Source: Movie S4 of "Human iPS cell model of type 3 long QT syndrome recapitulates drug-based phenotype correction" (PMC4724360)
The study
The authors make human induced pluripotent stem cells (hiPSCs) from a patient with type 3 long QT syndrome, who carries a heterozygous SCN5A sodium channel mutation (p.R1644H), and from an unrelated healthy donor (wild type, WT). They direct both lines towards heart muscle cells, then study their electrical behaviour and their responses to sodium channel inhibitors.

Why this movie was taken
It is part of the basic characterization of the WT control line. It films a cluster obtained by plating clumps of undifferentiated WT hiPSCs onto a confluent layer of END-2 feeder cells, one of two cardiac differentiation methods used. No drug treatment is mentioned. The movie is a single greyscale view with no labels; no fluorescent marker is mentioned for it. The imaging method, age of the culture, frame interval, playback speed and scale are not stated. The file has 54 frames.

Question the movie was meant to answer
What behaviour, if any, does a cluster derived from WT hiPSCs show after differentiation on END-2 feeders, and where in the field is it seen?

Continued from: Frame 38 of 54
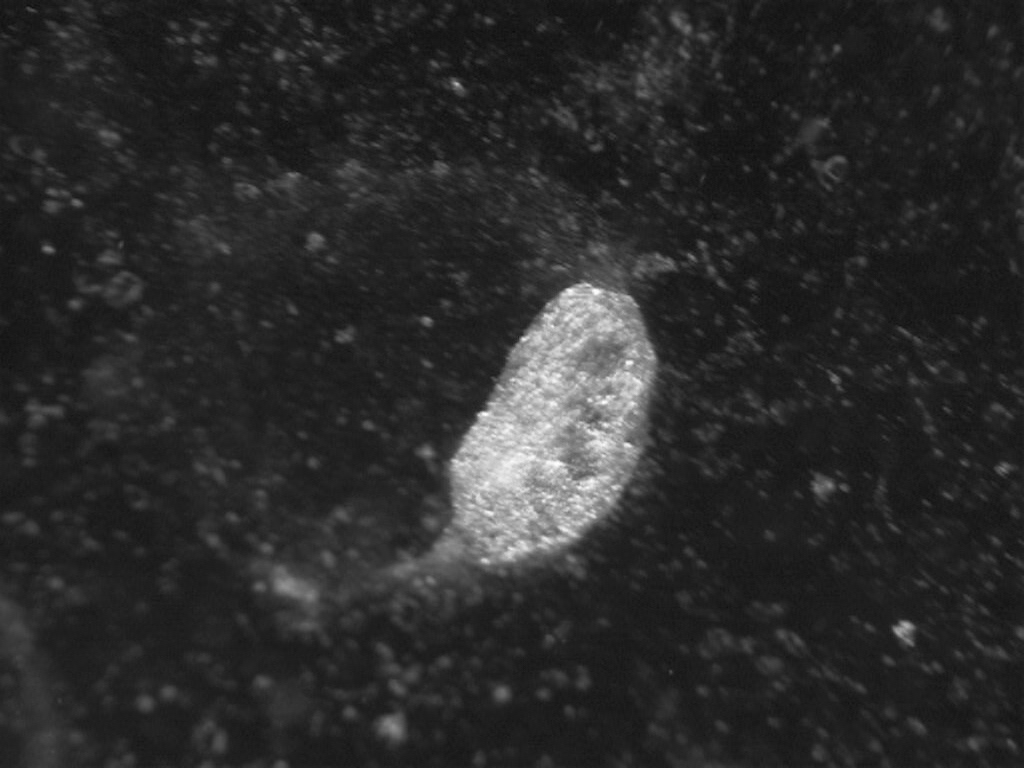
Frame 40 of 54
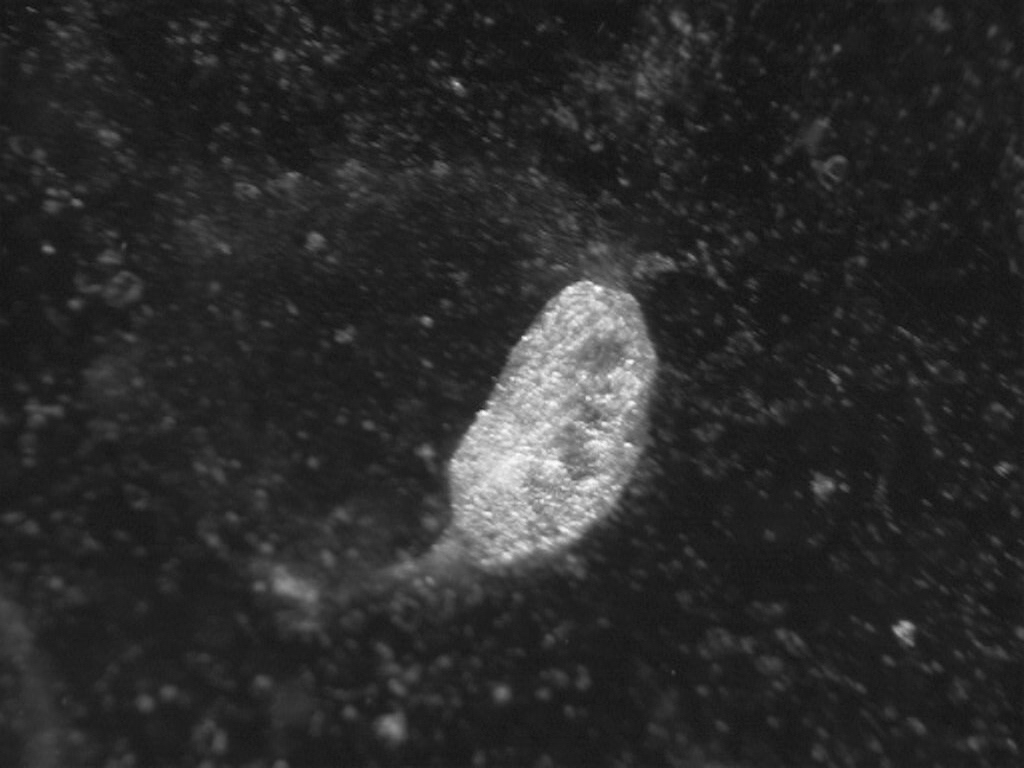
The cluster is relaxing, and by frame 40 it has already regained over 40% of the length it lost. Between frames 38 and 40 both ends move apart again: the fringe end returns outward along the long axis, and the strand end and the strand's root ease back from the middle. The feeder layer farther off stays still, so the tissue itself is lengthening.

Falling cytosolic calcium is probably letting cross-bridges detach in the cardiomyocytes, while stretched matrix and neighbouring non-contractile cells push the tissue back toward its resting shape. Pumping by SERCA and export by sodium–calcium exchange would drive that fall, but neither is visible here. The fringe end has recovered a larger share of its movement than the strand end, and the middle of the cluster shifts slightly toward the fringe. The strand end may therefore hold tension a little longer, or its attachment may slow its return.

This reversal weakens the idea of a lasting passive shift and favours a real beat, with a quick onset, a brief hold and now a release. Full return to the resting outline is still needed to close the cycle, and a single beat cannot yet show rhythm.

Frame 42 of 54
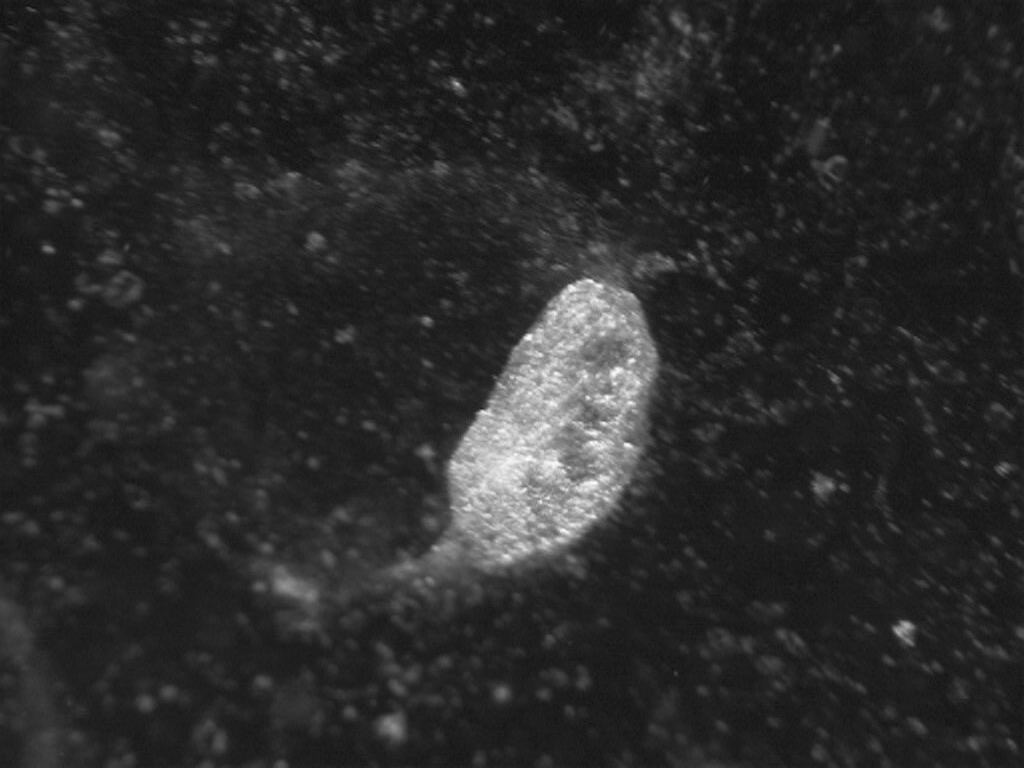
The cluster continues to relax and by frame 42 has recovered about four fifths of its lost length. The fringe end moves further outward along the long axis, the flank beside the uppermost darker patches swells back out, and the flank above the strand eases outward. The strand end also withdraws from the middle, and the strand's root slides back toward its resting place. The feeder layer farther away stays still, so the tissue is releasing its own tension rather than drifting.

The release runs in the same direction as at frame 40 and is spread over several steps, each smaller than the largest steps of shortening. That asymmetry fits cardiac muscle: single hiPSC-derived cardiomyocytes filmed elsewhere also took longer to relax than to contract [PMC3984432], because calcium removal, cross-bridge detachment and viscoelastic re-expansion are slower than calcium release. Recovery at both ends and both flanks suggests that much of the cluster took part, although passive tissue may simply be following contractile neighbours.

A single beat is now the best explanation, but whether the cluster has fully regained its resting outline is not yet settled.

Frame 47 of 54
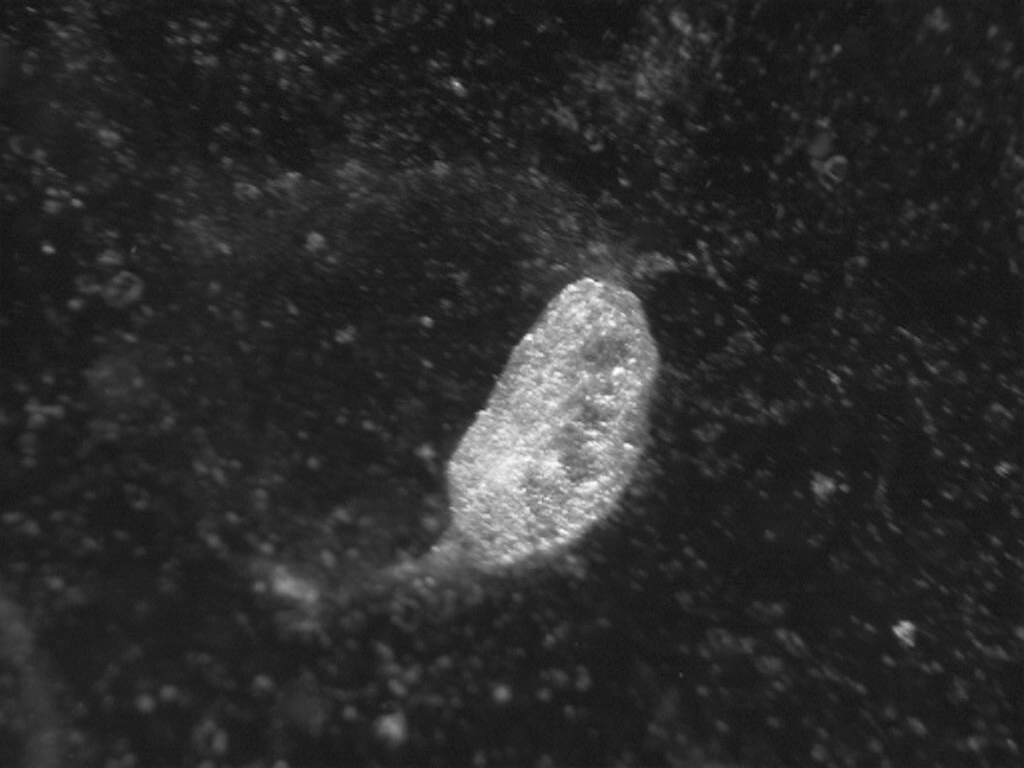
The cluster is finishing its relaxation and settling toward mechanical rest. From frame 42 to frame 47 the remaining shortening falls from about a fifth of its peak to only a few percent of it, mostly in the first two steps. Both ends ease the last small distance apart, and the strand's root comes back nearly to its starting place. The feeder layer is not visibly pulled.

A release that slows as it nears completion fits cardiomyocytes in which few cross-bridges remain attached, with the tissue's elasticity supplying the last re-expansion. Calcium is probably back near its diastolic level, though nothing here measures it.

Quick shortening, a brief hold and a slower, tapering release together make one apparently spontaneous beat the best reading. It moved the fringe end most and the strand end next, with the middle and the lower part of the patchy flank moving least. No second shortening has begun, so rate and regularity remain unknown.

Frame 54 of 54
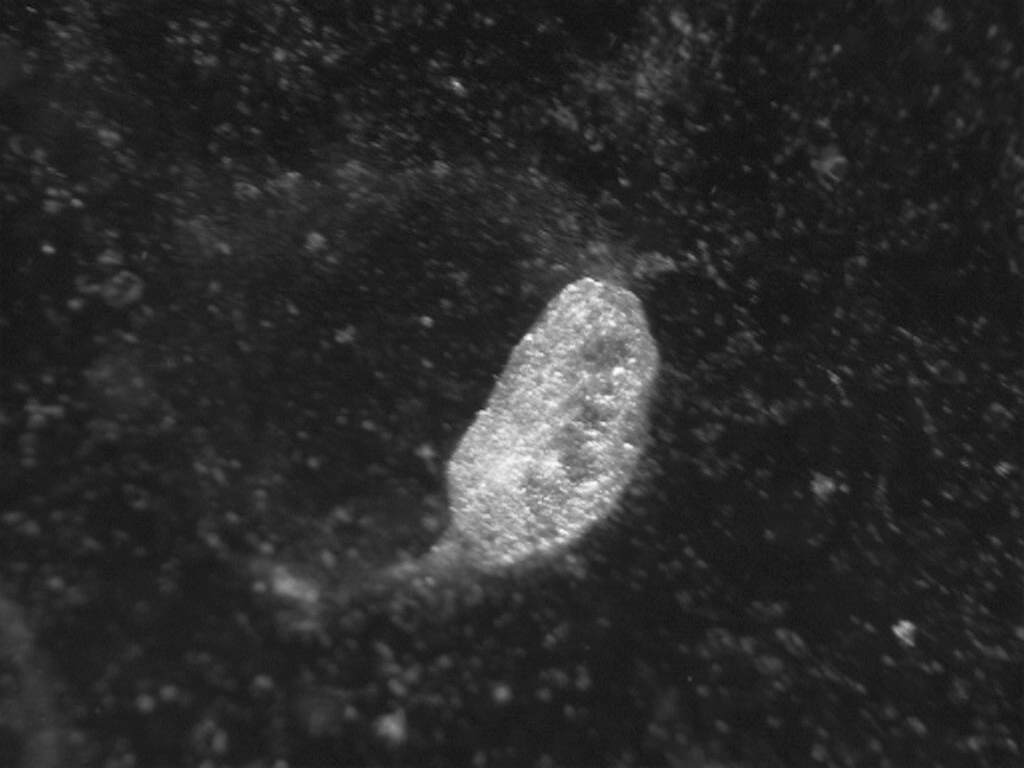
The cluster is back at mechanical rest apart from a barely measurable last re-expansion, and no second beat starts before the movie ends. From frame 47 to frame 54 its rim, internal grain and both attachments look unchanged; the residual shortening falls from about 0.2% to 0.1% of the cluster's length. Such a long, fading tail fits viscoelastic tissue creeping back after the cardiomyocytes have let go. Several out-of-focus bodies around the cluster keep drifting the same way, probably as loose material in the medium.

This quiet supports reading the earlier stillness as diastole, with coupled cardiomyocytes relaxed while a pacemaker potential probably builds unseen. The beat took roughly ten frames or more, so another of similar size could not have slipped between frames. If it lasted between some hundreds of milliseconds and a second, as in other hiPSC-derived cardiomyocytes [PMC3984432], the quiet before it lasted at least one to two seconds, because its beginning was not filmed.

The WT cluster therefore shows one apparently spontaneous beat, shortening the compact tissue from both ends and tugging the root of the strand. Rhythm, rate and the role of Nav1.5 cannot be judged from it.

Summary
Part of the tissue grown from WT hiPSCs on END-2 cells has probably become electrically coupled cardiomyocytes that pace themselves. In such cells, an action potential raises cytosolic calcium, sarcomeres shorten, and calcium removal lets the tissue re-expand; only the mechanical result is visible here. The compact cluster stays visibly at rest from frame 1 to frame 32 and begins to shorten, barely, at frame 33. It contracts strongly at frames 34 to 36 and is shortest at frames 37 and 38, about 3% below its resting length. The fringe end and the strand end converge on a middle that hardly moves along the long axis; the flank above the strand and the fringe-end flank draw in, and the root of the strand is pulled toward the cluster. Release is under way by frame 39, is about four fifths complete by frame 42 and tapers beyond frame 47, more slowly than the shortening. By frame 54 outline and grain again match frame 1 almost exactly, so the deformation was reversible, as expected of a beat and not of lasting drift. The feeder layer away from the attachments stays still, while loose material drifts passively past. Times are in frames only, because the interval is unstated.

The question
The cluster contracts and relaxes once, apparently spontaneously, since no stimulus is mentioned. The movement is in the compact tissue near the centre of the field. It is largest at the fringe end, next largest at the strand end, and smallest in the middle and the lower part of the patchy flank. The strand's root moves with it, but mid-strand and the fringe barely yield and the END-2 layer beyond shows no clear movement. Frames 33 to 37 show shortening, 39 to 47 show release, and 54 against 1 shows recovery. The movie answers where movement occurs clearly, and what the behaviour is only partly: one beat supports contractile cardiomyocytes but cannot establish rhythmic beating, rate or cell identity.

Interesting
First, the pause is long. No beat occurs in the 32 frames before this one, about five times the beat's width at half height. Films of two other clusters in the study, one R1644H on END-2 cells and one WT made by directed differentiation, each show beats recurring at about five and four widths. In the opening frames here the cluster also creeps longer by about 0.1%, in the pattern of the late release, so it may still be recovering from an earlier, unfilmed beat; slow passive settling could look similar. END-2 co-cultured hiPSC clusters elsewhere beat at about 40–50 per minute [PMC5644063], but no rate can be given here. Confidence is high for the pause, low to moderate for the earlier beat. Longer timed recordings with field potentials, with and without pacemaker-current block, would test for a slow or irregular pacemaker.

Second, the two ends do not behave alike. The fringe end moves furthest and recovers a little sooner than the strand end. Cardiomyocytes may be denser or relax faster there, or the strand may restrain and slow the other end. Confidence is high for the pattern of movement, moderate for the small delay, low for the cause. Calcium imaging with motion mapping, then cardiac troponin T staining of the same cluster, would separate active from dragged tissue.

Third, the pull fades within a short distance. The strand's root is drawn inward and springs back, yet mid-strand moves only a trace and the feeder cells beyond do not visibly move. The attachments are probably compliant, or fixed firmly to the dish along their length. Confidence is high for the gradient, low for its cause. Traction force microscopy, or cutting the strand, would show how much load it carries.

